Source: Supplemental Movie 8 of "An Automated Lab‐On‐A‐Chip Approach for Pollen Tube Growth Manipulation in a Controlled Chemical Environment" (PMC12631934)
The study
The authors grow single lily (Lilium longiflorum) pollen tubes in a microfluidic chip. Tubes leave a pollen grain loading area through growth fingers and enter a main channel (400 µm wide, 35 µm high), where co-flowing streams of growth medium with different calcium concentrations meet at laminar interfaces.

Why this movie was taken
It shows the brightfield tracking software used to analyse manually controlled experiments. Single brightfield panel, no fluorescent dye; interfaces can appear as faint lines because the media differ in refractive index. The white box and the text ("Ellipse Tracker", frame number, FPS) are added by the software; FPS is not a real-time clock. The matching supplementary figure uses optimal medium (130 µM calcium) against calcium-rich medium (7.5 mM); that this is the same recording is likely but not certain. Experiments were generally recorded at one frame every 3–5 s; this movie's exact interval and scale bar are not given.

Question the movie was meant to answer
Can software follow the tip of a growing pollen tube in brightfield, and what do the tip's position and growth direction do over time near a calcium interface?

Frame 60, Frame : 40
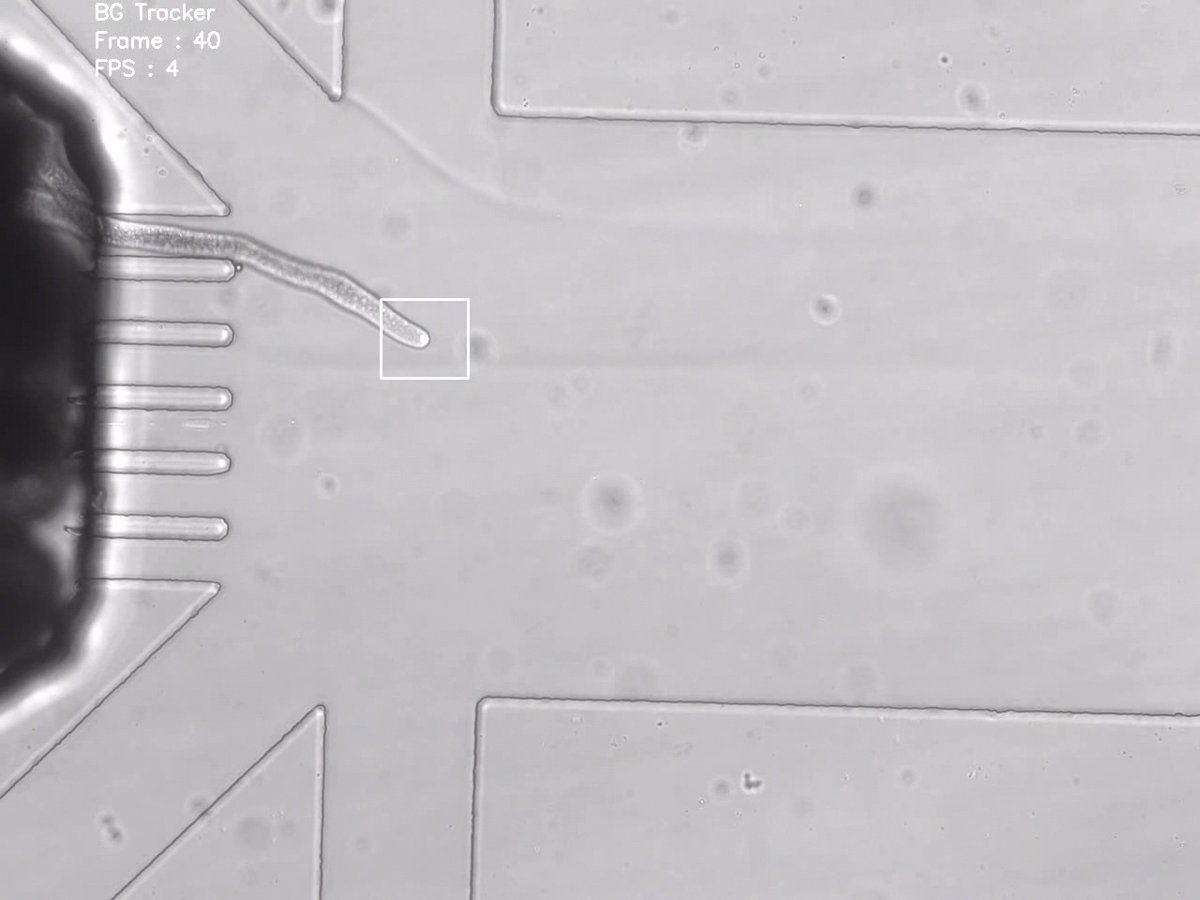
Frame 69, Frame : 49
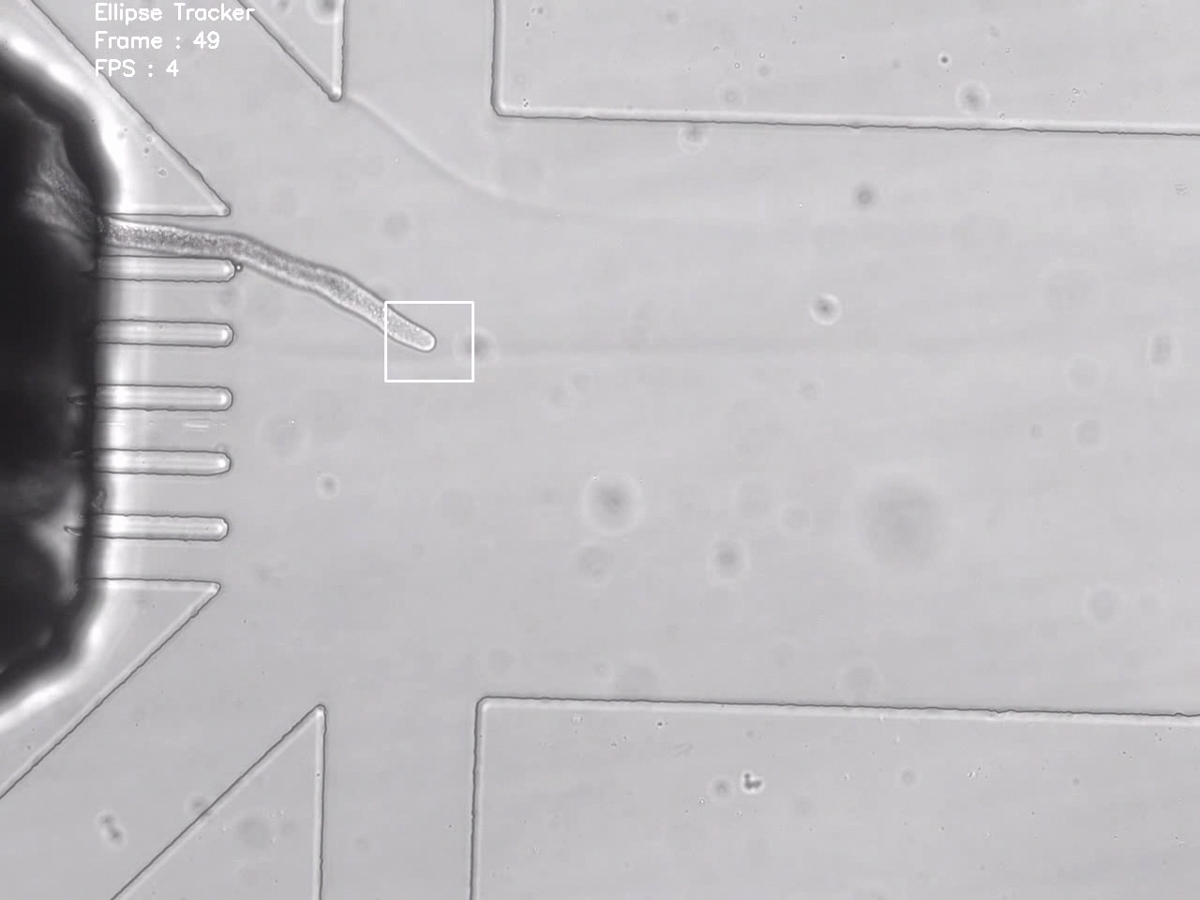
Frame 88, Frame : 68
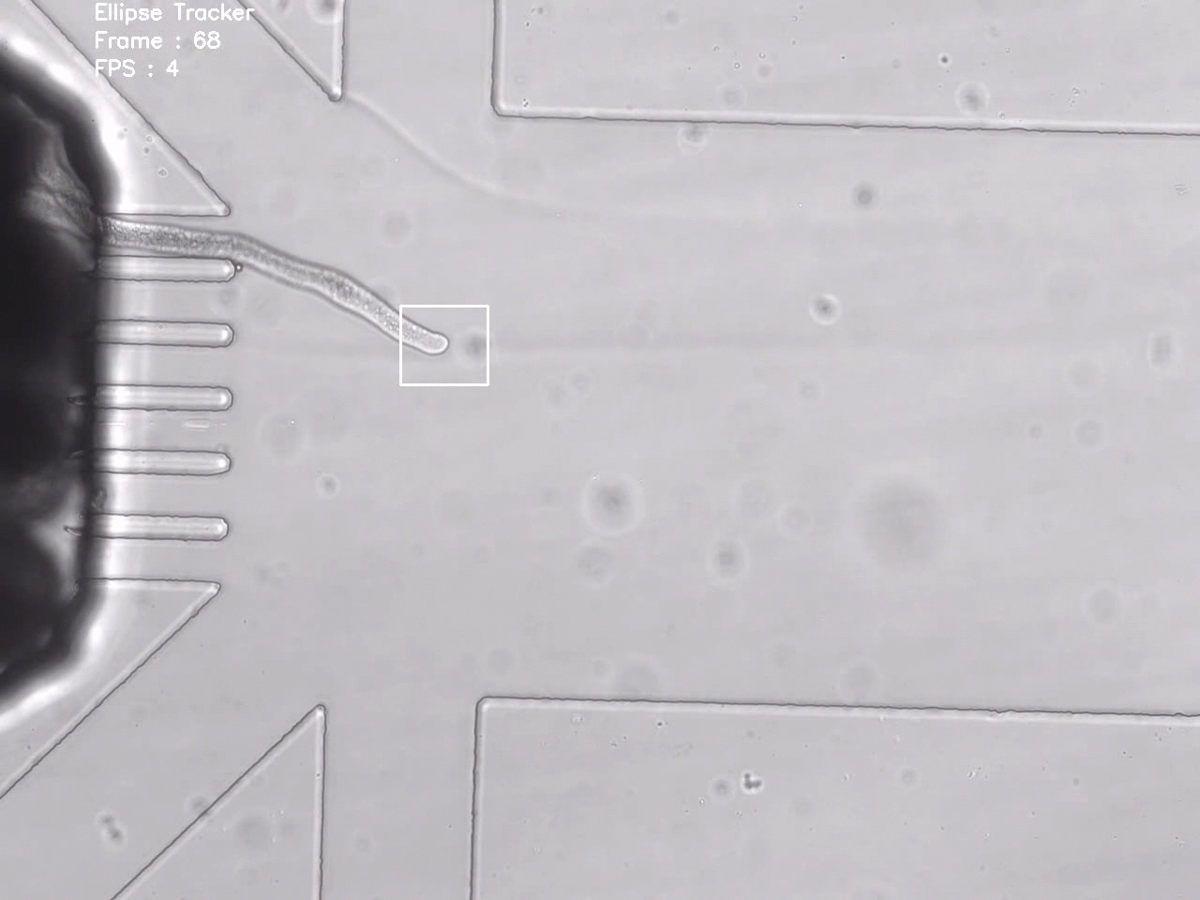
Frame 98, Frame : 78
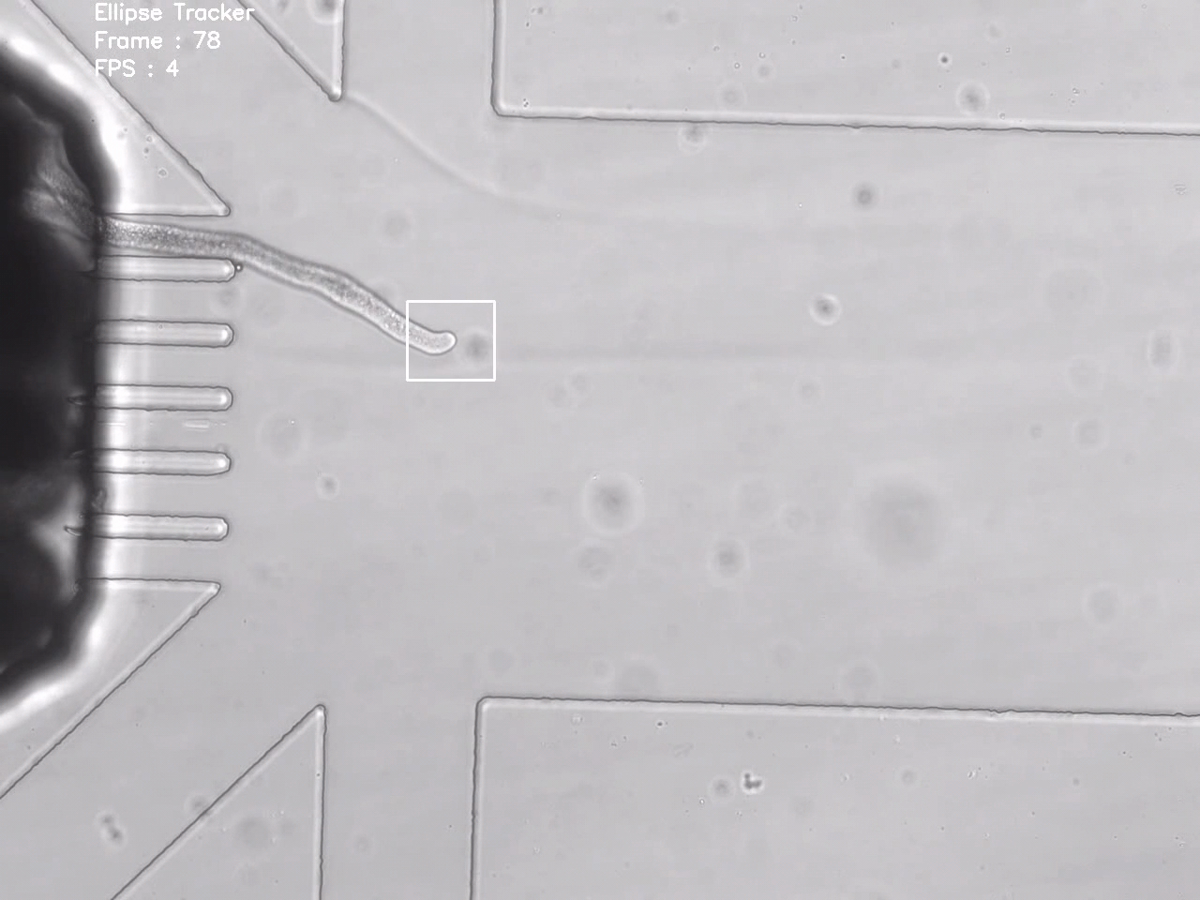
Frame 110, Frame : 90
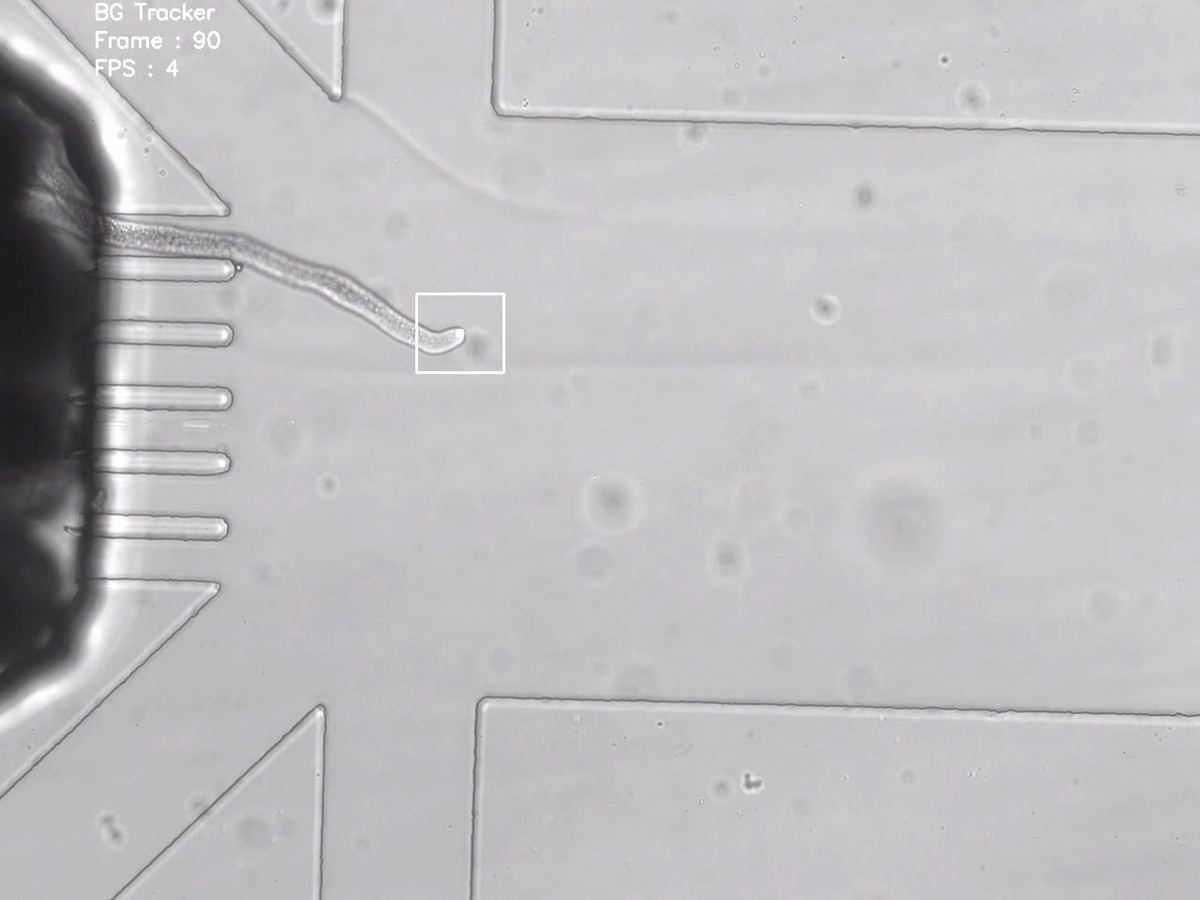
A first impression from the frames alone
Delayed turn away from the presumed 7.5 mM calcium stream after a long, half-dome contact. Seen: the interface reaches the dome at about clock 45, but the old heading holds until about clock 54. The apex then swings from about 25° toward the interface to about 20-25° away from it, while the older shank stays put. Inference: the lag of about ten frames and the fixed shank point to redirected apical growth, perhaps through rearranged calcium entry, actin and secretion, rather than passive pushing by flow. One tube with no uniform-calcium control leaves wandering possible.

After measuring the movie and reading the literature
Pollen tube turns soon after calcium stream approaches
In this one recording a lily pollen tube bends away from a calcium-rich stream by growing its tip in a new direction, starting within about half a minute of the stream being moved onto it, a turn the authors themselves plotted.

This is one tube making one large turn, with no control in the same tube and no imaging of the cell's interior. A lily pollen tube grows obliquely toward the faint line marking a calcium-rich stream and then bends away. The first reader saw the bend correctly, but read a long contact with unchanged heading followed by a delay. The turn is real; the delay does not survive as stated.

Supplemental Movie 2 is the same recording without the tracker box, with 130 uM middle and 7.5 mM side streams. Figure S11 gives 3 s per frame. The dome travels at about 26 degrees toward the interface until roughly clock 50, crosses zero at 66-67 and settles at -23 to -24 degrees. Meanwhile the older shank rotates less than one degree, so the bend is newly grown tube. Whether calcium entry, actin or secretion drove it is untested.

The interface is not fixed. It lies low at clock 40, rises about 12 um by clock 52-58, touches the lower dome edge at 44-47 and is nearest the dome centre at 59. Fitted onset is clock 53, with a shallow minimum. The lag is therefore 9, 6 or minus 6 frames, depending on which contact is chosen. Using tube axis instead of apex path postpones onset from 54 to 62. A delay of up to half a minute is possible but not shown.

Some measurements go against a simple exposure-response reading. Heading drifted about 8 degrees before contact. Between clock 12 and 44 turning rate correlates the wrong way with closeness, and without the main bout the correlation drops from 0.63 to 0.32-0.38.

Flow and chance remain weaker rivals. With optimal medium in all streams 0 of 5 tubes turned, and the example trace is flat. Yet Movie 9 shows a tube displaced just before turning, so flow can move tubes in this device. By eye, 3 of 3 other independent movies (6, 7, 9) show turning away from calcium-rich streams; lag was measured in none. Nitrate or osmolarity is not excluded, because calcium nitrate was varied.

The source paper plots this turn in Figure S11a and shows it in Figure 2b; Figures S9, S10 and S13 add distance, method and controls. None of these gives a contact-to-turn lag. In Arabidopsis, guidance machinery shifts before direction changes, so a short delay would be unsurprising. The finding is ordinary and already in the paper.

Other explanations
1. Genuine 10-30 s internal delay: about 0.12. For: onset 6-9 frames after edge contact; lag near 6 for interface position alone before contact. Against: interface still ramping, dome-centre contact after onset, whole-record lag 3-4 frames, and some gradient reaches the tip before the visible line (simulated at 20 mM; text within 30 um, Figure 3f about 20-25 um).
2. Passive pushing by flow: about 0.05 for this turn. Against: shank fixed while the new heading is laid down by elongation at 0.7-0.8 px/frame, and no turning when flow ratios changed in controls. For: late shank creep here, and in Movie 9 the tracker box jumps about 15 px and the visible shank shifts the same way between frames 25 and 28, just before that tube's turn. So flow can displace tubes in this device.
3. Spontaneous wandering: about 0.08. For: drift before contact, no control in this tube. Against: 0 of 5 controls turning, flat example trace in S13a.
4. Nitrate or osmotic response instead of calcium: not excluded, because Ca(NO3)2 was the varied salt with other reagents constant. It overlaps with the best explanation.
5. Tracker artefact: rejected for the turn (box-free copy shows it), but tube-axis angles lengthen the apparent lag.
6. Contact with the out-of-focus particle at x~475: unlikely; the turn starts with the dome centre at x~429, before the outlines meet.

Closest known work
PMC12631934 (source, opened): same recording and same turn, plotted. Left over: interface position against time and the dependence of the lag on how contact and angle are defined, for this one tube.
PMC5698331 (opened at passages): Arabidopsis tubes turning toward AtLURE1; active ROP1 shifts and wall material is deposited asymmetrically before growth direction changes. Same: redirected apical growth with an internal step before the turn. Differs: attraction, peptide, other species.
PMC5371762 (abstract only): calcium, alkalinity and secretion in oscillating lily tubes, not turning.
PMC6404937, PMC9037660 (abstracts only): microfluidic chemotropism assays; the openings seen do not mention calcium avoidance.

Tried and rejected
Background-subtraction segmentation was contaminated by the moving interface and replaced by a gradient-magnitude mask on Movie 2. Segmentation inside the tracker box failed once the particle entered it. A bout-by-bout dose response was tested and dropped: correlations within clock 85-140 (0.26) and without the main bout (0.32-0.38) are modest, and before contact the distance correlation is reversed. The circular-shift test uses one autocorrelated trace and is weak. A lag in Movie 9 was attempted and abandoned: the box jumped with the tube and the interface estimate was unsteady.

